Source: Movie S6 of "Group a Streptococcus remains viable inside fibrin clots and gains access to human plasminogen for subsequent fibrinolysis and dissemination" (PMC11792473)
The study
The authors film GAS with fibrin clots, in dishes and in an engineered microvessel device, and test the parts played by human plasminogen (hPg) and the bacterial protein streptokinase.

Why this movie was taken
It places bacteria and fibrin in a 3D endothelial setting, human umbilical vein endothelial cells (HUVECs) grown on collagen I hydrogel. GAS is the skin-tropic patient isolate AP53, with streptokinase intact, expressing mCherry (described as red; looks orange here). Fibrin is green (fluorescently labelled); overlap would look yellow. Grey is transmitted light. One panel; printed clock 0 to 1080 min, 109 frames, so about 10 min apart. Scale bar 100 µm. As captioned, a fibrin clot was put in the device first, then free GAS and hPg (175 µg/mL) were added. Unsure: the paper's figure for this condition covers only 6 h, while 0 to 1080 min matches its experiments with GAS enclosed in fibrin beforehand, so the files may be swapped.

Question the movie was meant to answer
What happens to the fibrin and to the bacteria in this device over time, and where?

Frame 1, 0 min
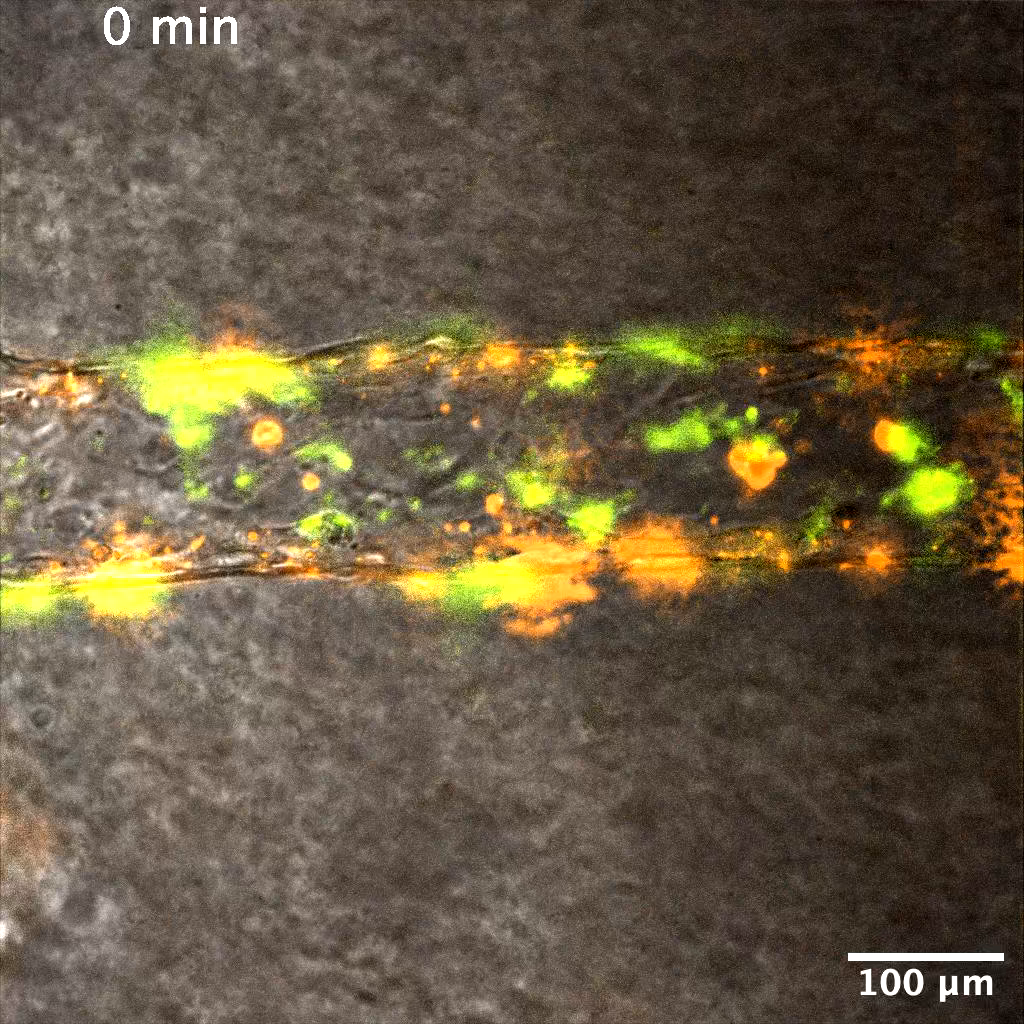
The system is a small engineered vessel: a tube about 140 µm across, lined by HUVECs and embedded in collagen I hydrogel. In a real vessel, the endothelium separates blood from matrix, and fibrin forms a mesh that can seal damage and trap bacteria. GAS can undo that mesh. In other work, its streptokinase binds human plasminogen and forms an activator complex that generates plasmin, which cuts fibrin; skin-tropic strains such as AP53 also hold plasminogen and plasmin on their surface. With streptokinase intact and hPg stated to be present, the movie tests whether fibrin is lost, and whether GAS then grows, disperses or crosses the wall.

At the start, fibrin is still present, as separate clumps along the endothelial walls and in the lumen rather than as one continuous plug. GAS is already abundant in dense aggregates, mostly along the walls, and several coincide with fibrin, while other fibrin pieces carry little mCherry. This mixture fits either bacteria enclosed in clots or free bacteria that have attached, so it does not settle the labelling doubt. Some mCherry extends tens of micrometres past the wall line, but blur from the curved wall could produce this, so it is not yet evidence of invasion. Most of the collagen appears free of bacteria.

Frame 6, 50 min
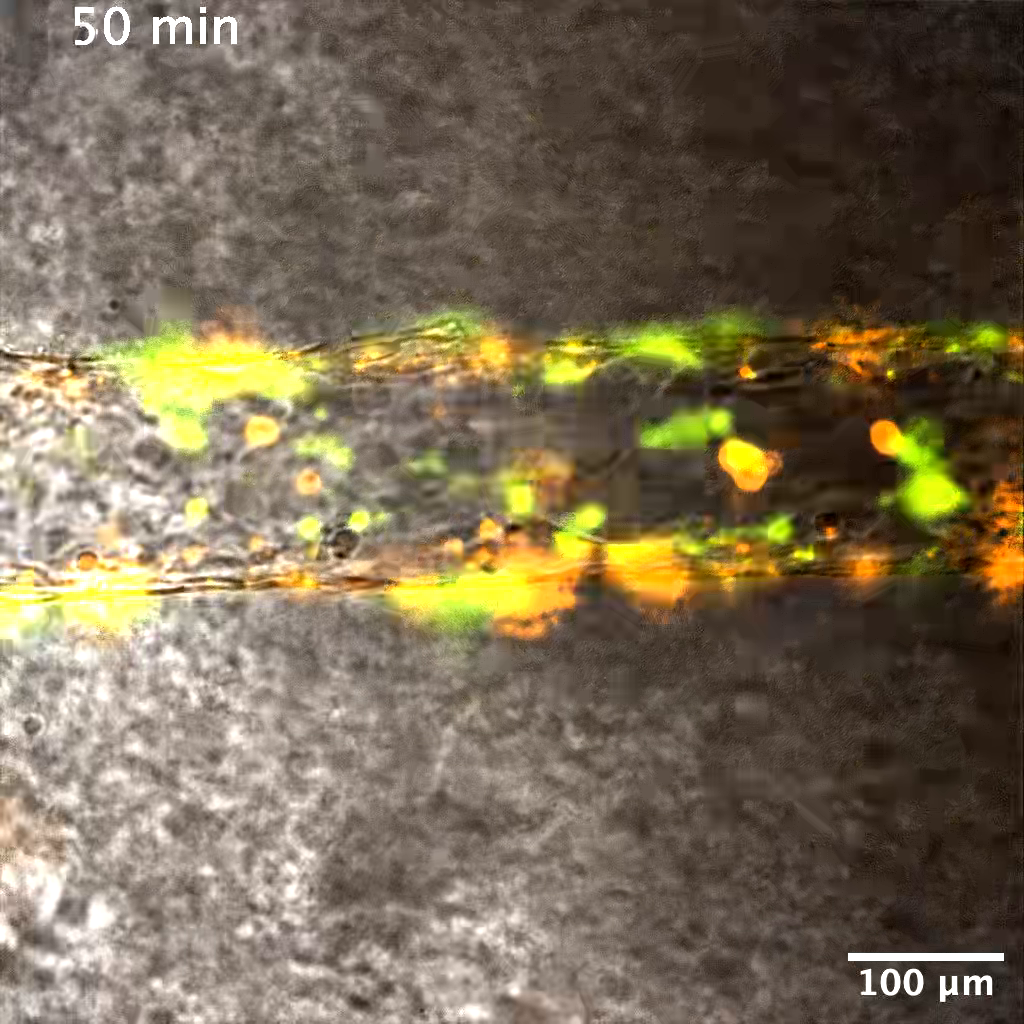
The fibrin holds over these 50 minutes, so any plasmin formed so far has not cleared the main deposits. The large fibrin masses on both endothelial walls keep their place and approximate extent, including those packed with GAS. Small lumenal pieces shift or gather into compact spots, and the fibrin over a dark, rounded body near one wall disappears, leaving bright spots beside it; local lysis, drift or loose attachment could each do this. Along the same wall fibrin becomes more prominent, from scattered speckles to threads and patches beside the GAS strip. Loose fibrin is probably settling there, though the wall also comes into sharper focus. Streptokinase probably still has to accumulate and activate plasminogen before loss outpaces the mass of fibrin.

GAS shows no clear expansion. Its wall aggregates stay in place, and one lumenal cluster becomes smoother and more compact without gaining area, so this is rearrangement rather than growth. The vessel outline widens from about 140 to 150 µm, but the nearby collagen shifts much less than the wall line, so refocusing probably explains most of it. No new mCherry spreads into the collagen. The brighter view at 50 min reflects transmitted light and does not indicate growth or matrix change.

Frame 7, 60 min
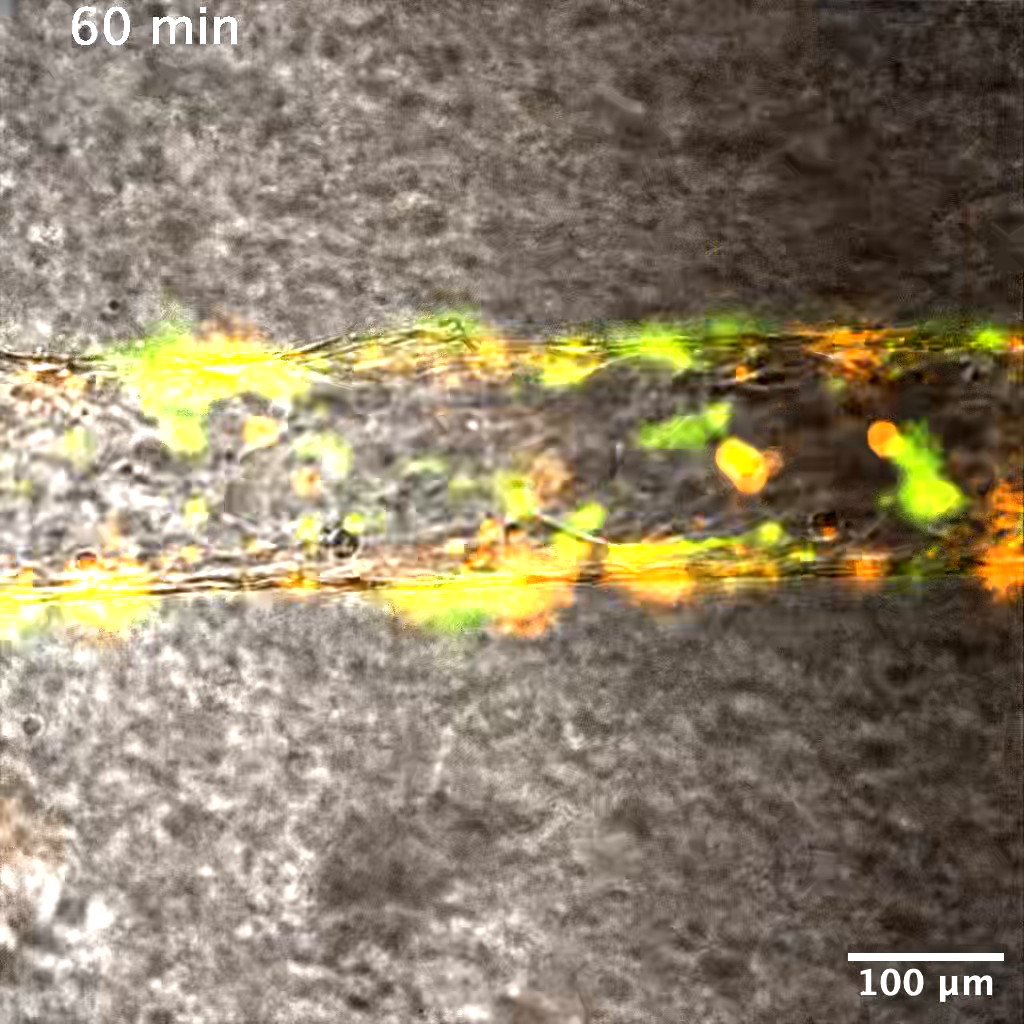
The system is essentially unchanged over these 10 minutes: the fibrin is still holding and GAS is not visibly spreading. The large GAS-rich fibrin masses on both walls keep their extent, and the lumenal pieces stay in place, so any plasmin activity remains too weak or too local to clear them. The two fibrin spots beside the dark, rounded body also persist, which gives no sign of continuing lysis there. Along one wall, separate fibrin patches now look joined into a strip, but the sharper view could account for this, so it is not evidence of new fibrin. Paler lumenal pieces likewise accompany brighter transmitted light and do not show loss.

Ten minutes is shorter than a typical GAS doubling time in rich medium, so stable mCherry aggregates do not mean growth is blocked. The fine lines along the vessel edges remain largely continuous, and no new GAS signal appears in the collagen, so there is no visible breach.

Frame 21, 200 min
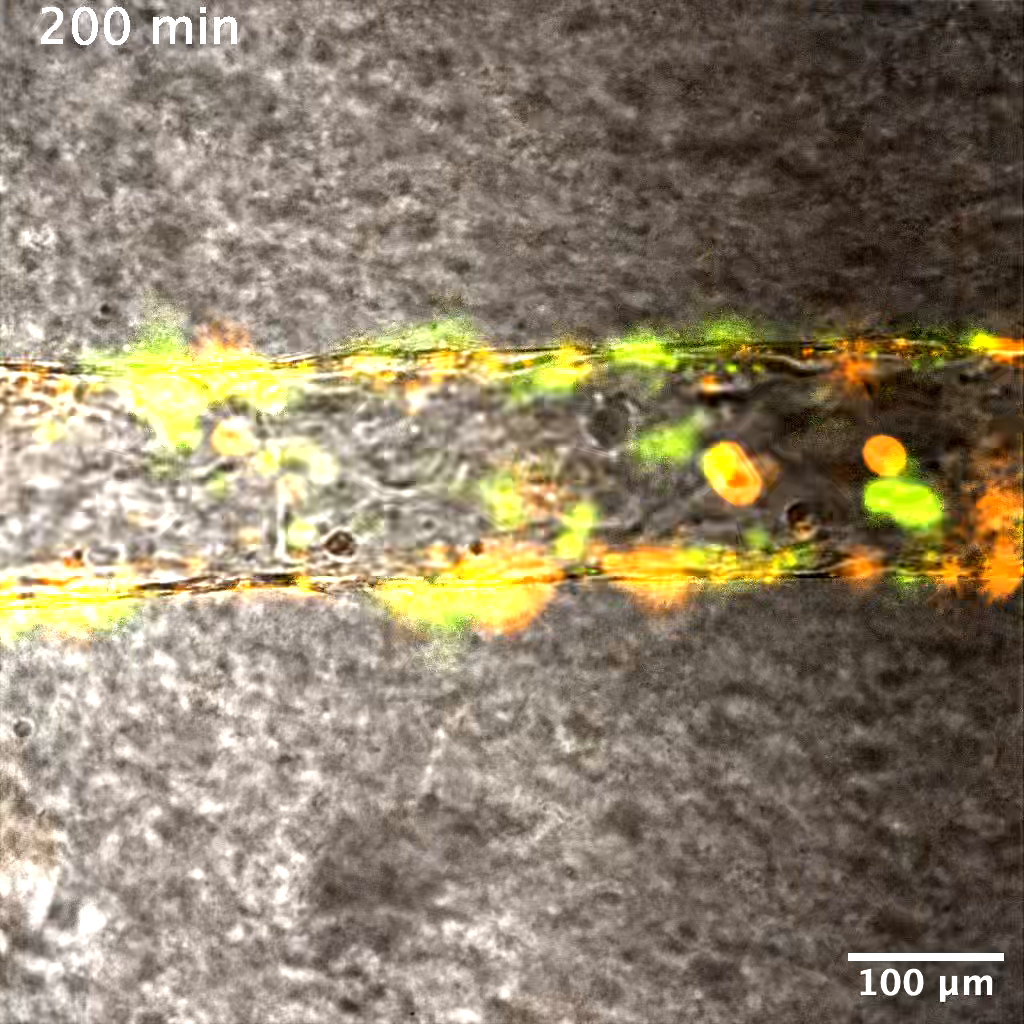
The fibrin is being rearranged, but it is not yet being lost: its total signal at 200 min is within about 5% of that at 60 min, and the largest wall masses hold. Along one wall, mostly between about 80 and 130 min, one stretch of the GAS-rich strip shifts from mixed signal toward mainly mCherry while neighbouring stretches gain fibrin. Sliding or pulling along the wall fits this better than lysis. The lumenal GAS cluster near the middle of the vessel shows more and then less overlapping fibrin, with no lasting loss. Plasmin activity is probably still building; in other work with AP53 and human plasminogen, clots likewise held for a time and then dissolved within tens of minutes (PMC8230121).

The lumenal fibrin is also compacting. One elongated piece shortens gradually into an oval beside a round GAS cluster; another briefly meets its neighbouring cluster, then draws away and shrinks. HUVECs may be pulling on it: the lumen narrows by about 5 µm, and the collagen on either side follows inward by one or two micrometres, as expected from a contracting endothelium. Cut tethers or drift could still move single pieces.

The central lumenal GAS cluster enlarges by about a fifth, mostly before 160 min, while other aggregates show no clear expansion. This is far less than several doublings, so growth in the aggregates is slow or confined. The endothelial boundary persists, and the collagen gains no clear GAS signal.

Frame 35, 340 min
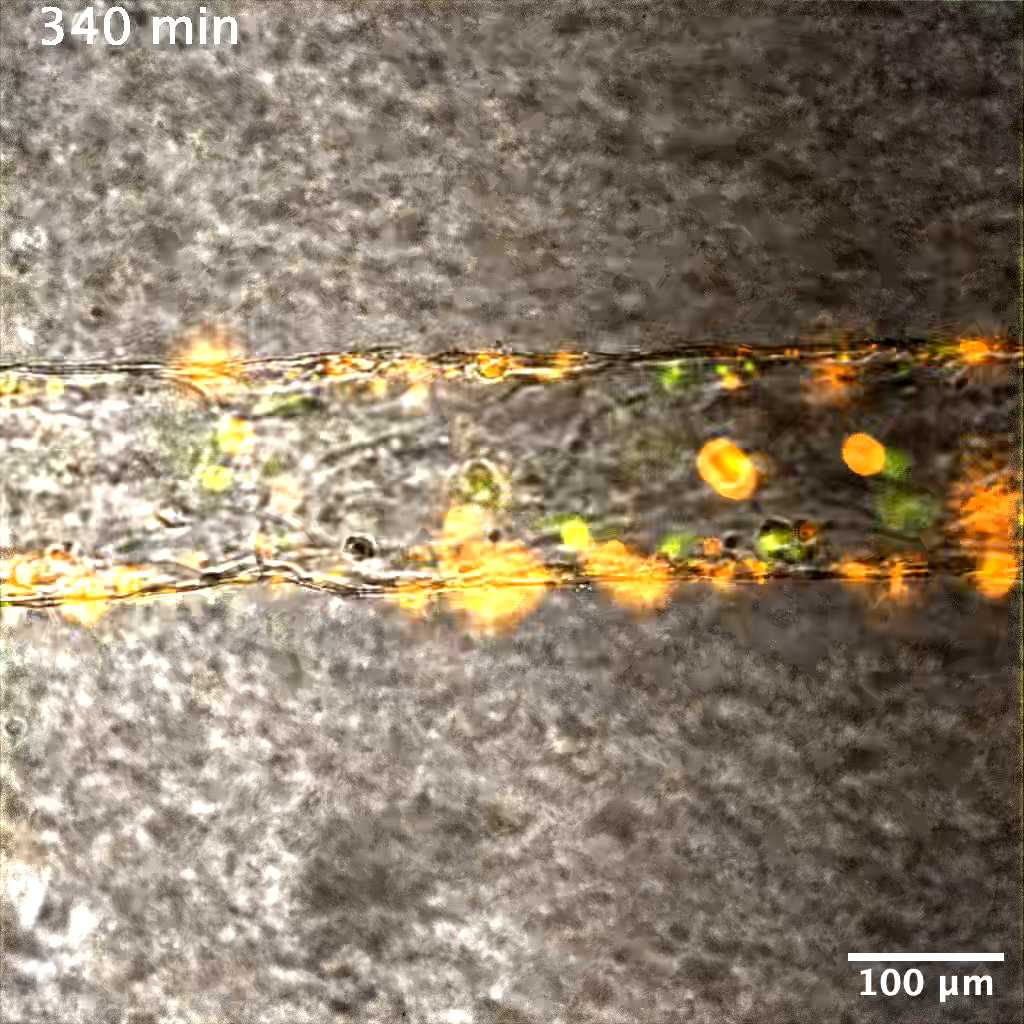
Fibrinolysis now overtakes the deposits, with most loss between about 250 and 320 min. The largest wall mass collapses by 290 min to a GAS core. GAS-poor patches along the same wall mostly disappear by 320 min, and the oval lumenal clot loosens and fades until almost gone at 340 min. Because mCherry persists where fibrin vanishes, a general focus change or signal loss is unlikely. Streptokinase-driven plasmin is the probable cause: the lag followed by rapid loss fits accumulating activator, and dissolution of GAS-poor fibrin suggests that activator or plasmin acts beyond the bacterial surface. HUVEC plasminogen activators could contribute.

Residual fibrin includes bright signal in or on rounded bodies, possibly cells that have taken it up or shelter it.

GAS remains mostly in wall aggregates, so losing fibrin has not produced visible mass dispersal or clear growth. Part of one endothelial edge now bows into the lumen, perhaps from retraction or detachment, but no GAS visibly spreads into the collagen.

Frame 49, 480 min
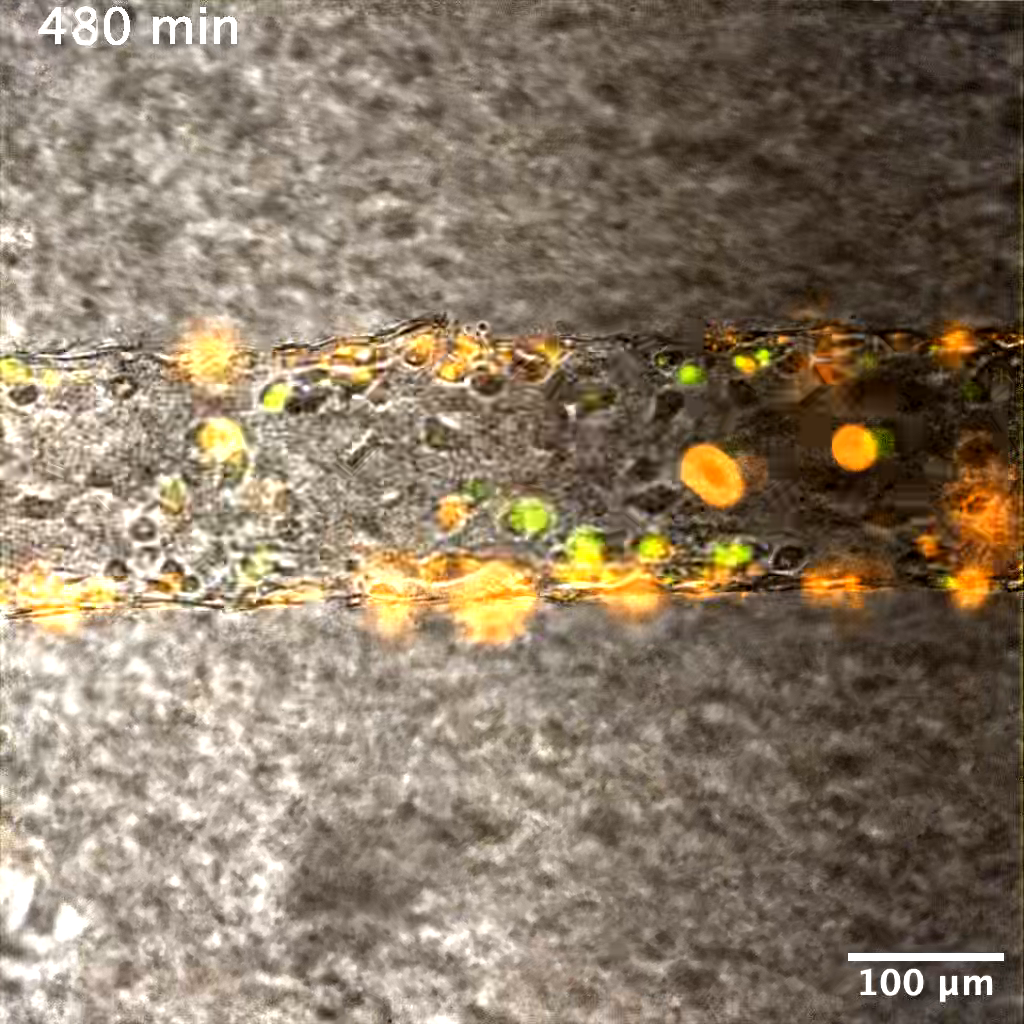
The endothelium is now failing, and the vessel slackens: its walls, drawn slowly inward until about 300 min, move apart from about 350 min, and the lumen widens from roughly 145 to 160 µm. The collagen on both sides shifts outward too, by about 8 µm in all, so this is real release of tension and not only a focus change. HUVECs then round up: elongated outlines give way to many dark, rounded bodies along both walls and across the lumen, increasingly from about 410 to 460 min. This follows the main fibrin loss. Plasmin loosening cell-matrix contacts is a likely cause, since plasmin generated by AP53 redistributed integrin β1 and made keratinocyte layers retract without added killing (PMC8230121); GAS toxins such as streptolysins, or acid and nutrient depletion, are others.

Fibrinolysis is incomplete. Diffuse lumenal fibrin beside the round GAS cluster mostly fades by 390 min, but compact, bright deposits persist and become rounder, several on or in rounded cells. HUVECs probably gather or internalise these remnants, which could shield them from plasmin.

GAS aggregates hardly enlarge, and mCherry outlines or fills rounded bodies along one wall, suggesting attachment or uptake. From about 400 min, however, the lumen between the cells becomes finely grainy and loses about 15% of its brightness while the collagen keeps its own. Free GAS multiplying in the lumen would do this, as would cell debris; diffuse mCherry does not yet show which. No GAS visibly advances through the collagen.

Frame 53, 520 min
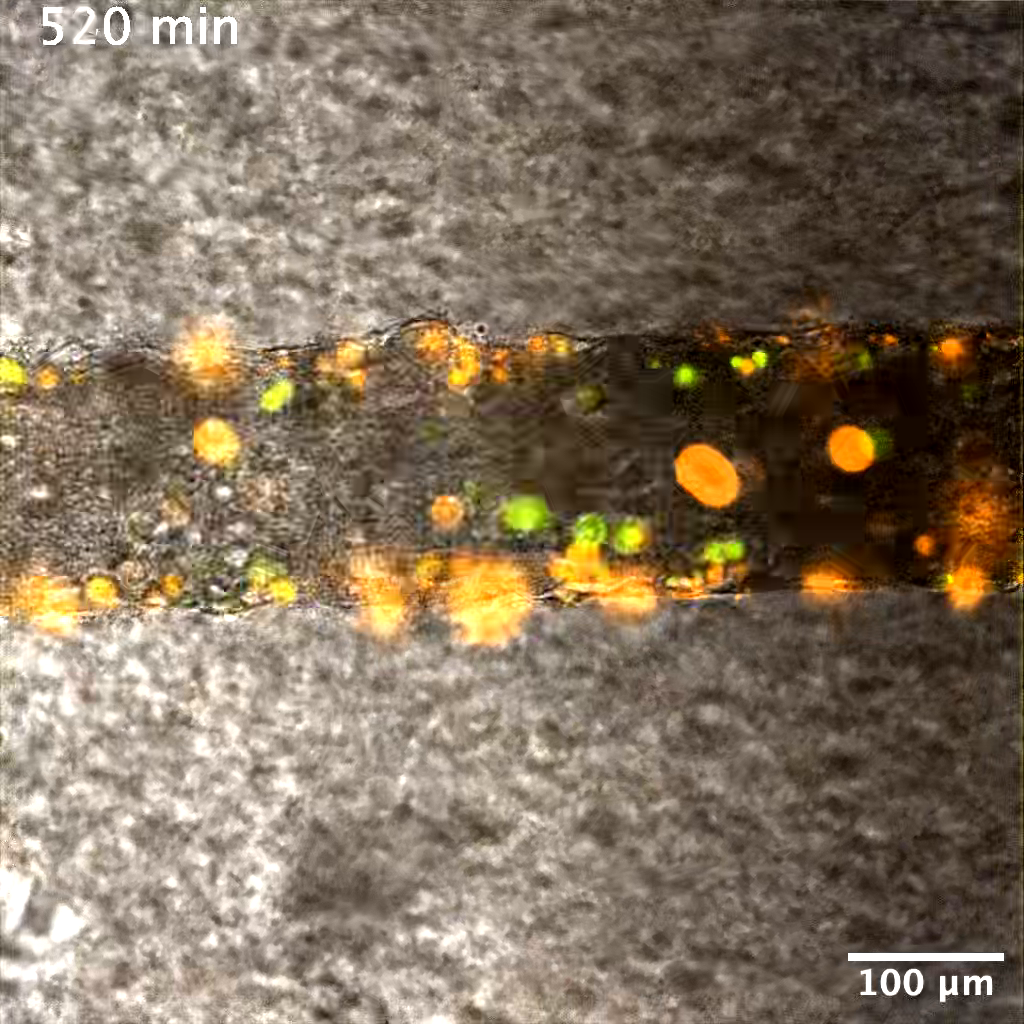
The HUVECs now progress from rounding to losing their optical identity, probably because they are dying. The dark, bright-rimmed cells seen across the lumen at 480 min lose contrast, mostly from about 500 min, and few remain distinct by 520 min. Membrane permeabilisation, for example by streptolysins, would reduce their refractive contrast, but detachment or the increasingly cloudy lumen could also hide them. Along both walls, long strips carrying mCherry and fibrin break into separate round bodies, as expected if the last spread cells carrying this material are retracting. The walls move only slightly further apart, so most endothelial tension has probably been released.

The gradual dimming of the lumen now accelerates: much of it loses about a third of its brightness in 40 minutes, and the end that was already dark loses more than half, while the collagen keeps its brightness and texture. A general lamp change is therefore unlikely. Together with the earlier fine grain, this is what GAS multiplying in suspension would produce, although cell debris could add to it. Diffuse mCherry in the lumen does not clearly rise, so growth is probable but unproven; low oxygen could limit mCherry maturation.

Most compact fibrin remnants persist, with only a small tail beside one GAS cluster disappearing, so lysis is now slow. GAS aggregates hold their places, and none visibly advances into the collagen.

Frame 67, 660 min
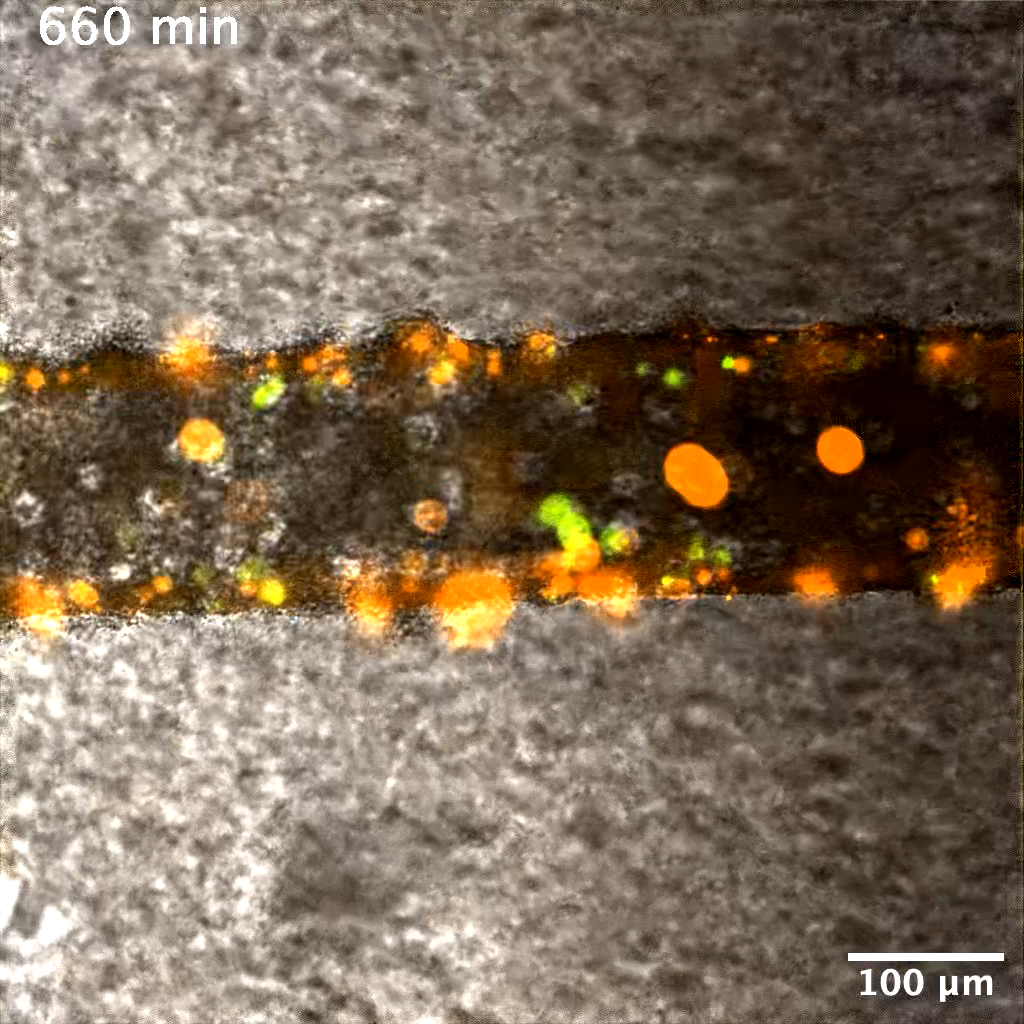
GAS now appears to be multiplying outside its original aggregates. A diffuse mCherry haze builds steadily along one wall through this interval, and after about 600 min it is also clear along the other wall and, more weakly, in parts of the lumen. Dim signal is recorded coarsely before 600 min, so its apparent sudden onset there is not biological. The lumen darkens further, and together these support bacterial growth in suspension or on the wall, because cell debris alone would not add mCherry. Protein leaking from lysed GAS could contribute, but would not by itself explain the added opacity. The round aggregates barely enlarge, so growth is probably fastest where bacteria have better access to nutrients.

The fine endothelial edge gives way to a dark, grainy fringe, and pale, granular bodies in the lumen look like dead or dying HUVECs. The fringe probably contains bacteria and debris; it roughens the collagen border and moves outward by only a few micrometres, with no mCherry front entering the gel.

Fibrin lysis continues slowly: the remnant beside one round GAS cluster disappears and several small ones fade. By 540 min, another shifts against a wall-side fibrin–GAS cluster and then persists, so not every loss of position is lysis.

